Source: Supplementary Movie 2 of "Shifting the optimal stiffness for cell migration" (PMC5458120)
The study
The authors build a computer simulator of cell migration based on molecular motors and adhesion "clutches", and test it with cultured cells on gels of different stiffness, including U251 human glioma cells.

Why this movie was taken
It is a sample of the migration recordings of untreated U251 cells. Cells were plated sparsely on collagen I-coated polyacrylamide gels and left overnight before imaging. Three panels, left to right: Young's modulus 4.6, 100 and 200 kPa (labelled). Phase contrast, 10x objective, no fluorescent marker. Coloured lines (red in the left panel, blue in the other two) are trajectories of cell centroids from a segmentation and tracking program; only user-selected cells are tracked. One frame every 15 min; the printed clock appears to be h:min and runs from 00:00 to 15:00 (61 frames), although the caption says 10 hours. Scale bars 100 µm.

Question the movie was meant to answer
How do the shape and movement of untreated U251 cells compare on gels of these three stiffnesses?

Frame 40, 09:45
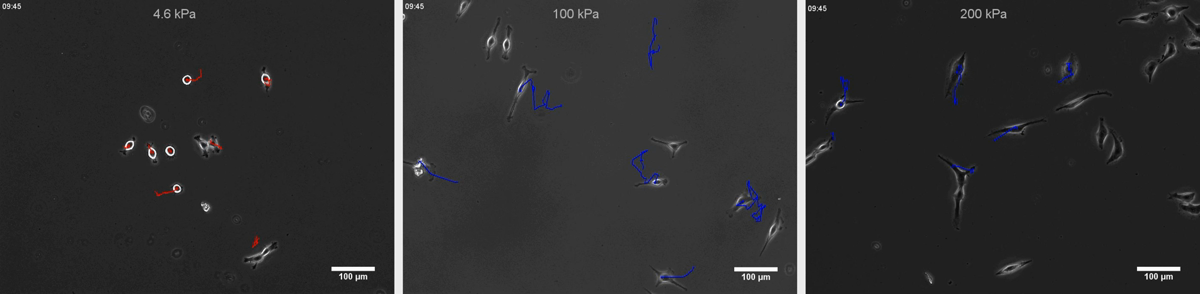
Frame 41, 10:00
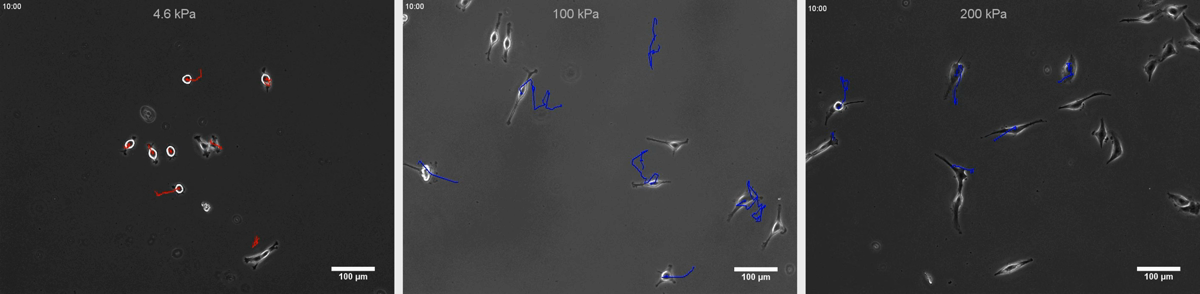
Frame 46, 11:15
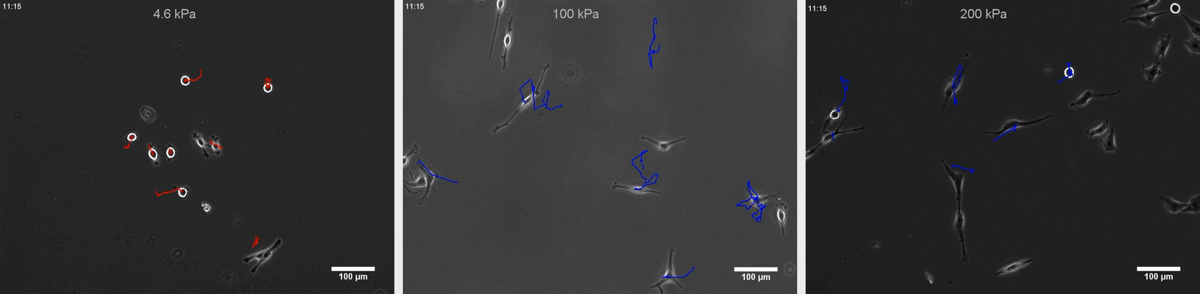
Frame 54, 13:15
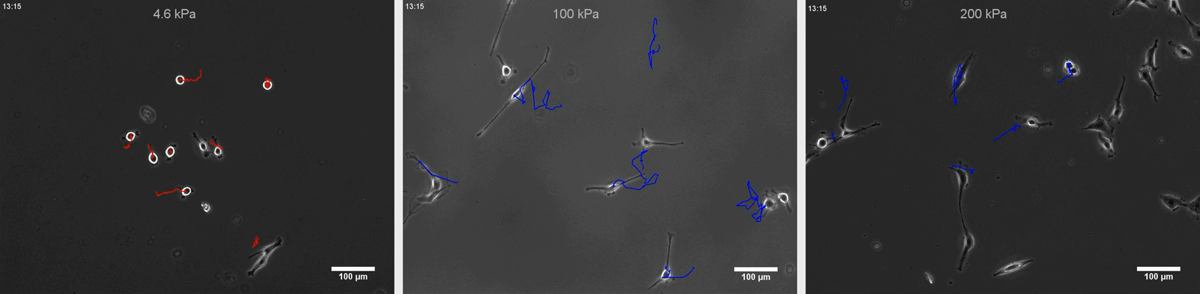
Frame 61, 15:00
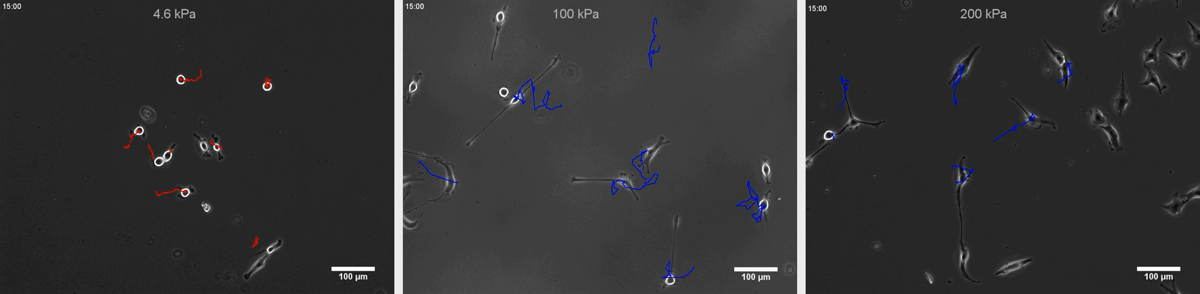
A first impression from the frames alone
A former multi-armed cell stays compact and bright for about 6 h without dividing, and shifts about 100 µm onto a spread neighbour. The notes do not follow this cell. It is three-armed and nearly stationary until about 08:30. By 09:00-09:15 it is a compact bright body, and it still is in every sampled frame to 15:00. No furrow or paired daughters are seen, whereas other rounded cells here usually cleaved within about 45-90 min. Its body moves roughly 100 µm down and left, to and along the spread daughter of the neighbouring cell, after its printed track has largely stopped updating. It therefore travels further when compact than it did when spread, which is opposite to the stiffness-shape trend. Possible causes are prolonged mitotic arrest, a switch to weakly adherent bleb-like crawling, or being carried by (or crawling over) the neighbour.

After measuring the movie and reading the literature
Compact cell slides along its own arm
One brain-tumour cell on a stiff gel drew in its arms and moved its body about 100 µm along the line of one remaining arm to a neighbour, then stayed compact with small active edges; whether it was simply preparing to divide cannot be told before the movie ends.

Two things cannot be tested here: what force moved the cell, and where it was in its cell cycle. The report concerns one cell.

The first reader saw a three-armed U251 cell on 200 kPa become compact, remain undivided and shift about 100 µm onto a neighbour. The displacement is real: the body is continuous over frames 34-61 and moves 103 µm net. The spread cell beside it at the end is a daughter of the left-hand ball.

The timing needs correcting. The bright body keeps long arms until about frames 46-49, so the arm-free stage is about 3 h rather than 6 h. It first creeps 52 µm toward its lower-left arm. After the opposite arm is lost it covers 73 µm in 1.75 h, and then drifts back 23 µm. Its direction lies 14 and 6 degrees from the line to the arm tip in two stages, with 95th percentiles of 25 and 20 degrees allowing for an assumed hand error. In 4 of 4 abrupt retractions in two other cells, the body also moved toward the leading arm. Two facts count against simple recoil: those moves took one frame, whereas this one took seven and overshot; and the left ball did not move when its last arm went. Movement along the arm is seen; contraction is inferred.

Carriage by the neighbour does not explain the fast move (step cosine -0.19). In the last 2 h both bodies move similarly, but not significantly.

The compact state is ambiguous. Away from the neighbour, edge texture exceeds that of smooth balls about to divide in 25 of 26 frames, but only slightly at frames 48-52. More importantly, bright cells with arms that later divided are textured too, and 4 of 4 such cells that I followed divided, with a fifth rounding in the last frame. Those were partly selected for dividing. Against an approach to division, this cell went 3 h after losing its arms without cleaving, and its edges became more active again. I put motile interphase at 50% and a slow approach to division at 40%; mitotic arrest proper is unlikely.

While spread the cell wandered 108 µm and ended 8 µm from its start. One cell cannot contradict the paper's population trend.

The paper's four figures and full supplement text do not report this; the main text was searched by keyword. Body translocation along a process and rounding after adhesion loss are known. What remains is one ordinary example.

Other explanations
1. Slow approach to division, cut off by the end of the movie (about 40%). FOR, and against my first report: 4 of 4 bright, armed cells that I followed to an outcome divided (left ball and two others on 200 kPa, one on 100 kPa), and a fifth became a smooth ball at frame 61. Bright armed cells that later divided also had textured edges (3.0-46 grey levels), so edge texture does not exclude a pre-mitotic state. These cells were picked partly because they divided, so the count is biased. AGAINST: this cell lost its long arms by about frame 49, then did not divide in 3 h, and its edge texture rose again (2.7-4.1 at frames 48-52, 4.1-14.0 at 53-61).
2. Mitotic arrest proper (about 5%). Against: edges in 25 of 26 frames exceed the smooth mitotic controls; fast translocation. Near-smooth frames 48-52 leave a brief rounding possible.
3. Carried by the neighbour as main cause (about 7%). Against: step cosine -0.19 during the fast move; 0.01 over frames 46-61 (permutation p=0.18, not significant). For: 0.41 in frames 53-61 (p=0.30, not significant). Neighbour positions by hand.
4. Bleb-like crawling (about 8%). For: multi-frame, overshooting motion. Against: it follows an existing arm; no sustained bleb is resolved at 2.4 µm per pixel.
5. Wrong identity (under 3%): body continuous in all frames.

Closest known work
Nearest opened: PMC11790904 (opened, passages), neurons extend a leading process and then translocate the soma by rear actomyosin contraction. Same: body moves along a process already laid down. Differs: neurons, 3D, mechanism tested. PMC10165398 (opened, passages), interphase HeLa cells round after partial loss of adhesion, resembling mitotic rounding. Same: retraction to a compact body. Differs: enzyme-induced, minutes, no translocation. Abstract only: PMC7490296 (saltatory two-step neuronal migration), PMC7477119 (cancer cells migrate by tethering to stromal cells), PMC4328143 (stable-bleb migration). Left as new: only one U251 example on a 200 kPa gel, ending compact beside a neighbour; no new mechanism.

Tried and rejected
Noise-normalised edge texture failed on zero-noise compressed backgrounds; the absolute version mixed in the neighbour and was replaced by away-facing sectors. Threshold segmentation lost the body under the blue track; replaced by an overlay-masked centroid. Upper 100 kPa ball rejected: outside the crop. Mobile 100 kPa ball, frames 31-39, not used: absent at frame 32, identity unsure. My earlier claim that edge texture makes an interphase state likely is withdrawn. Earlier arm angle of 12 degrees corrected to 14.

